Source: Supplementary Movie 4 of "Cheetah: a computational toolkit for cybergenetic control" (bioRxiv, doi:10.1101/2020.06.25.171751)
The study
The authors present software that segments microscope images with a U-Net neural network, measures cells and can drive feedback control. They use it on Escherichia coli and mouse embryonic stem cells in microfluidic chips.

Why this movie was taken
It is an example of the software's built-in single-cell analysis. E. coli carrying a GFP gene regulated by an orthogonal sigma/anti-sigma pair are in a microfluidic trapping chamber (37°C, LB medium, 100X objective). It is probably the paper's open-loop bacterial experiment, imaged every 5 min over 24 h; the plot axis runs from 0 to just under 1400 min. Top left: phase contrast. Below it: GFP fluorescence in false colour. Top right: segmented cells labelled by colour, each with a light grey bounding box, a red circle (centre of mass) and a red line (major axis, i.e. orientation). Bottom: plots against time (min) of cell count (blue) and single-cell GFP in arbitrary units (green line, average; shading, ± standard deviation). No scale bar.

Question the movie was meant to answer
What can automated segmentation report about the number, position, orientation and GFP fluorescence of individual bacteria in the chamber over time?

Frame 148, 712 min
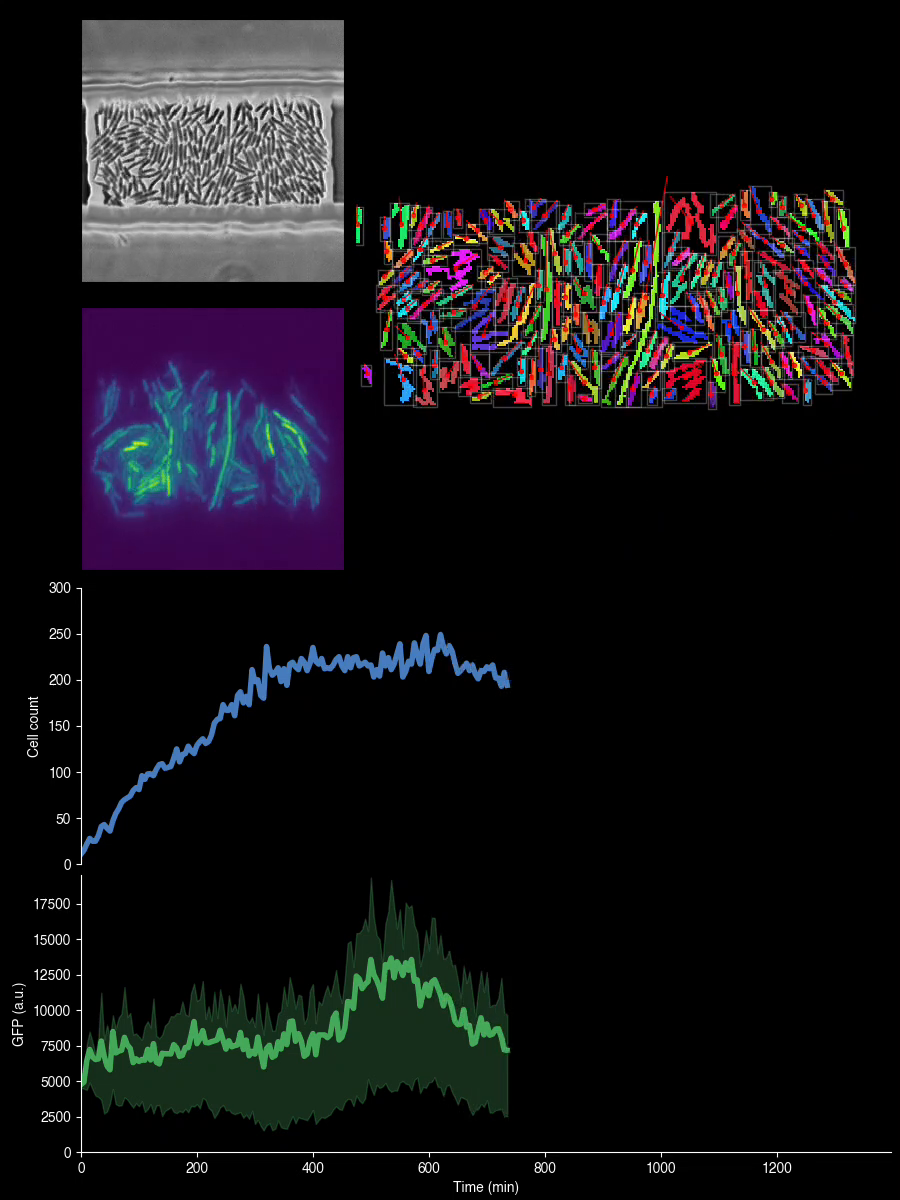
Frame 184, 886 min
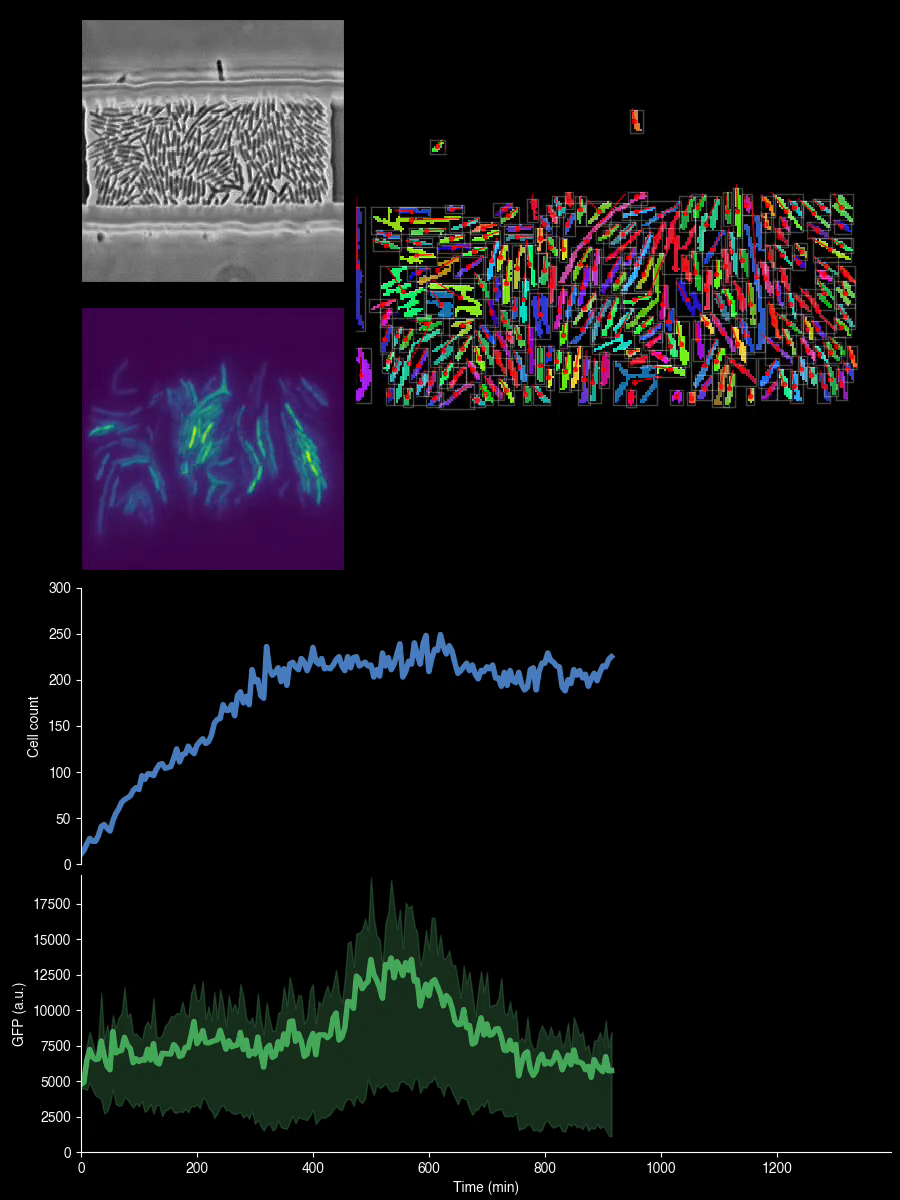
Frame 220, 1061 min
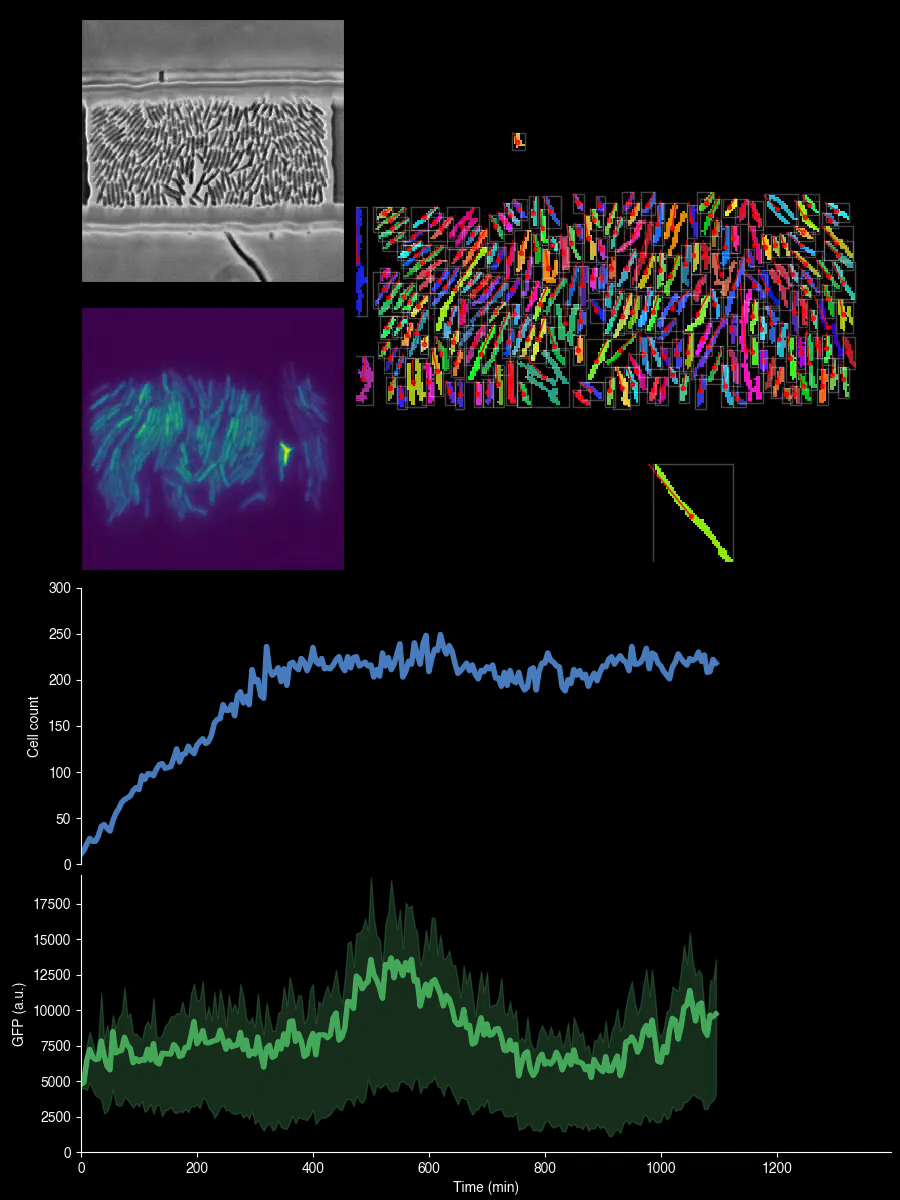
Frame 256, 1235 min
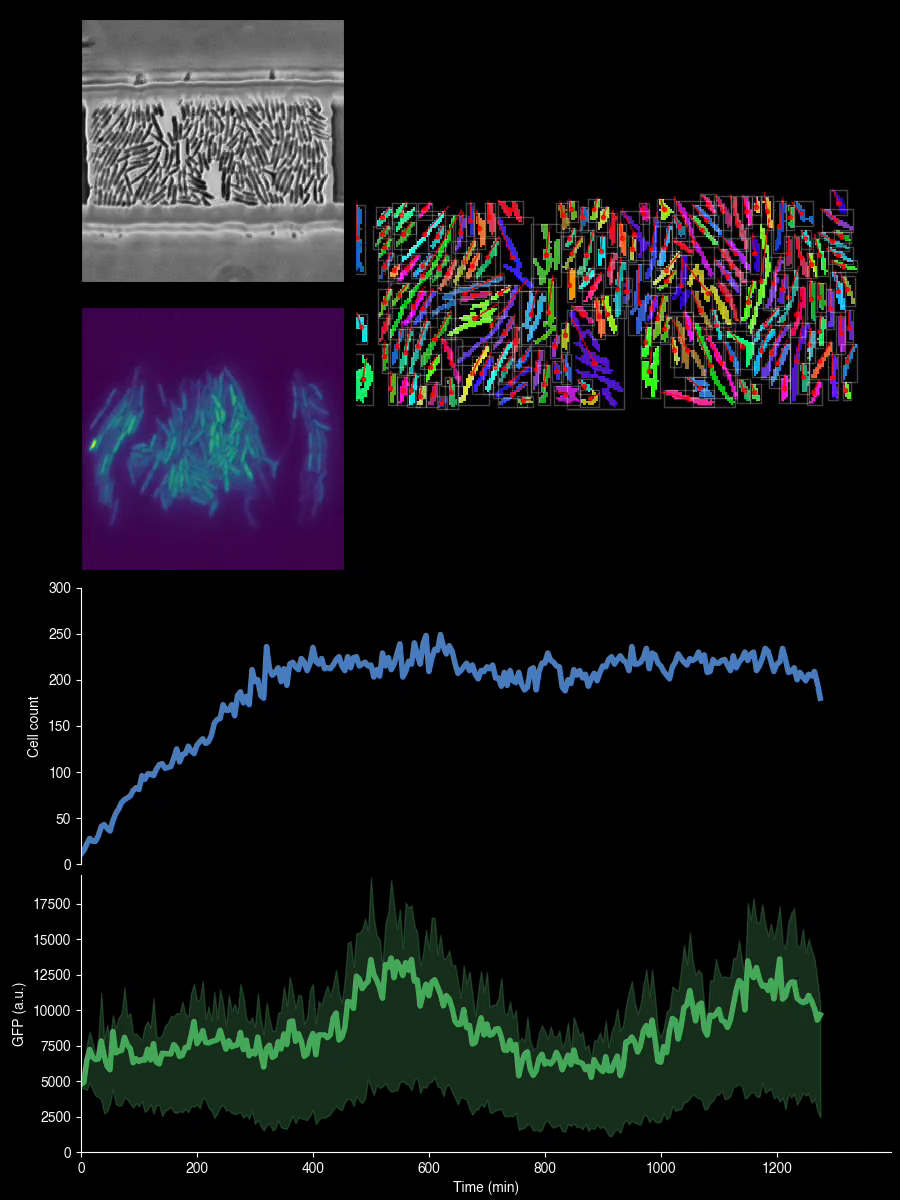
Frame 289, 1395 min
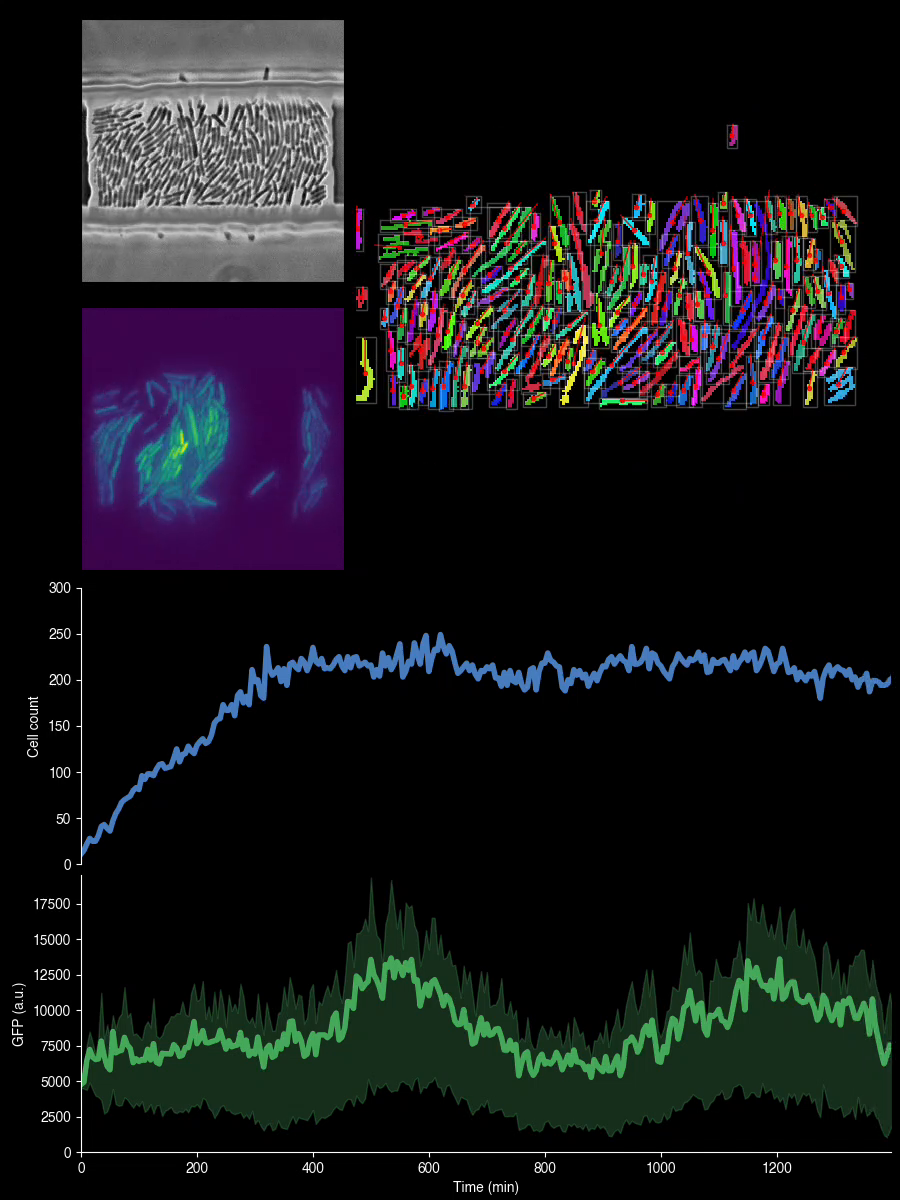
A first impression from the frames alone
A near-dark sector widens sideways through a full chamber and displaces GFP-expressing neighbours. Seen: rods fill this region in phase contrast and segmentation, but their GFP is near zero. The band widens from about a tenth of the chamber's length (1061 min) to a fifth (1235 min) and about a third (1395 min). Its bright rods dwindle to one. Known: a sigma-driven GFP gene costs resources, so mutants or plasmid-free cells can outgrow expressers. Inference: growth pushes cells mainly toward the long sides, so widening along the chamber is movement across the main outflow. That would be expected if the dark lineage grows faster, though neutral drift among the few cells that can hold the chamber midline could do the same. If its edges advance steadily, the edge speed could measure fitness cost inside the trap.

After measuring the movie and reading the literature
Dark bacterial patch widens while stretching slowly
In one full bacterial chamber, a patch of cells without green signal spreads sideways at a steady pace, although its cells stretch about 1-3% per five minutes along the outflow direction against 12% in the glowing strip beside it; why it is dark and what drives the spread are untested.

First, what is missing. This is one sector in one chamber (1 of 1). No cell was tracked individually, there is no second reporter or genotype, and exactly at the moving edge the growth comparison is inconclusive (stretch 4%, CI 1-10%).

The dark band is real. From about frame 248 a region of rods near the founding end falls to channel-background GFP while rods on both sides, and one inside, are bright in the same image. Phase contrast there is normal, and Movie 1, the same experiment drawn separately, shows the band. It widens from roughly 10 to 72 px of a 240 px chamber. Only the left edge moves, at a steady 0.95 px per frame.

The suggested reason, that the dark lineage grows faster, is not supported. I matched consecutive phase images with a stretch along the outflow direction, a method that recovered known synthetic stretches. Over 14 frame pairs, dark core cells stretch 1-2% per five minutes (CI 0-3%) and bright cells in the wall strip 12% (CI 10-14%). The bright block gives 8-14%, but matches poorly. Stretch falls from 8% to 2% with darkness, but all 90 darkest windows come from this one sector.

Darkness and slowness are not the same thing. A bright region at the far end also stretched only 0-2% in these frames, and the wall strip itself only 2% in frames 200-231. The sector slowed while still partly bright, so a local block on growth remains possible.

The border appears to be carried by moving cells, as the reader thought: sideways velocity rises from zero to -1.0 px per frame (12 of 14 pairs) near the edge speed. Whether the patch pushes, or relaxes into space that neighbours vacate, is unresolved.

Dark regions do not always win. They covered about a third of the chamber near frame 185 and under a tenth by frame 230, which fits lineage drift.

The cause of darkness is untested. Plasmid loss in medium with three antibiotics could explain loss of GFP and slow growth, but this is inference.

I found no report of this in the paper: Fig. 2B ends at 400 min and Fig. 2C shows means. Drifting boundaries in open channels, and slower cells holding or gaining ground, are known in kind. What remains is one measured case and a caution: widening in such a trap need not mean faster growth. The decisive test is cell tracking across both edges, in the other two imaged chambers too.

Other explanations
1. Faster-growing escape mutant (first reader). For: steady edge, bright cells displaced. Against: core stretch 0.01-0.02 per frame against 0.12 in the strip and 0.02 already at frames 240-255. The moving-edge window does not exclude it (0.01-0.10), nor does an advantage before frame 224, when these windows stretched 0.10-0.18. Probability 0.1.
2. Neutral drift of lineages holding the midline. For: dark area 33%, then 8%, then 35%. The earlier dark left region matched poorly (0.35; stretch 0.18 at one frame, 0.02 at two), so its growth is unknown. Against: unequal stretch beside the wall strip late on. Probability 0.25 for the late sector.
3. Passive refilling: bright columns drain and the slow patch relaxes into the space. For: gaps open in the bright area; bright cells next to the border also move left (-0.61 +/- 0.34, 9 of 14 pairs). Against: the edge is steady. Probability 0.35; may act with the best explanation.
4. Local block of growth (adhesion, debris, low roof, starvation). For: static, fixed place; slowing before full darkness; other bright places were slow at times. Against: cells nearer the wall grow at 0.12 late on; the same site gave 0.14 earlier (match only 0.48). Arrest alone does not erase GFP, mainly diluted by growth unless degradation-tagged (established knowledge). Probability 0.35 as cause of slowness.
5. Optical or display artefact. Against: bright rods on both sides and inside in the same image; seen in Movie 1. Probability <0.03.
6. Repeated phase frames. Background correlation reaches 0.93 once and 0.65-0.77 in some late pairs, but neighbouring regions change in the same pairs and slowness appears from frame 240. Probability <0.05.
Rivals 2-4 overlap and do not sum to one.

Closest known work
Nearest: PMC13674858 (opened, passages), simulations of two populations in open-ended monolayer microchannels. Same: rods in lanes growing to open ends; a boundary that drifts sideways; slower cells that can gain ground. Differs: there the slow winner is coccus-like and invades lane by lane; between rods faster division at most protects. It also states that slower cells outcompete or coexist with faster ones in confined systems, citing Coyte 2017, Giometto 2018 and an earlier two-strain experiment, none of which I opened.
PMC10718426 (opened, passages): theory of one open lane; spatial exclusion weakens fitness effects. Differs: movement along, not across, lanes.
PMC3817407 (abstract only): ECF sigma/anti-sigma toolkit; circuit class only. The paper describing this strain (reference 39) was not found.
Left as new: one measured case, in a synthetic-circuit trap, of a reporter-dark rod patch with low axial stretch and a border moving steadily sideways. The principle is not new.

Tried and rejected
Chamber-averaged block matching: whole-pixel peaks and matches near 0.59 underestimated growth; replaced by affine matching. First whole-movie scan failed for memory; rerun coarser. GFP against match score: rho -0.36, -0.13, -0.04, 0.02, -0.26 in five periods before frame 250 and -0.68 after, so darkness and stillness are clearly coupled only late. Null pairs 30 frames apart gave scores of 0.26-0.29 and scattered stretches, so poorly matched regions carry wide error. The strict threshold (index <15) edge fit was spoiled by frames with no band. Movie 1 as a check on the earlier dark wave was miscropped; a check was used. Individual cells were not segmented or tracked; the panel is 262 px wide.

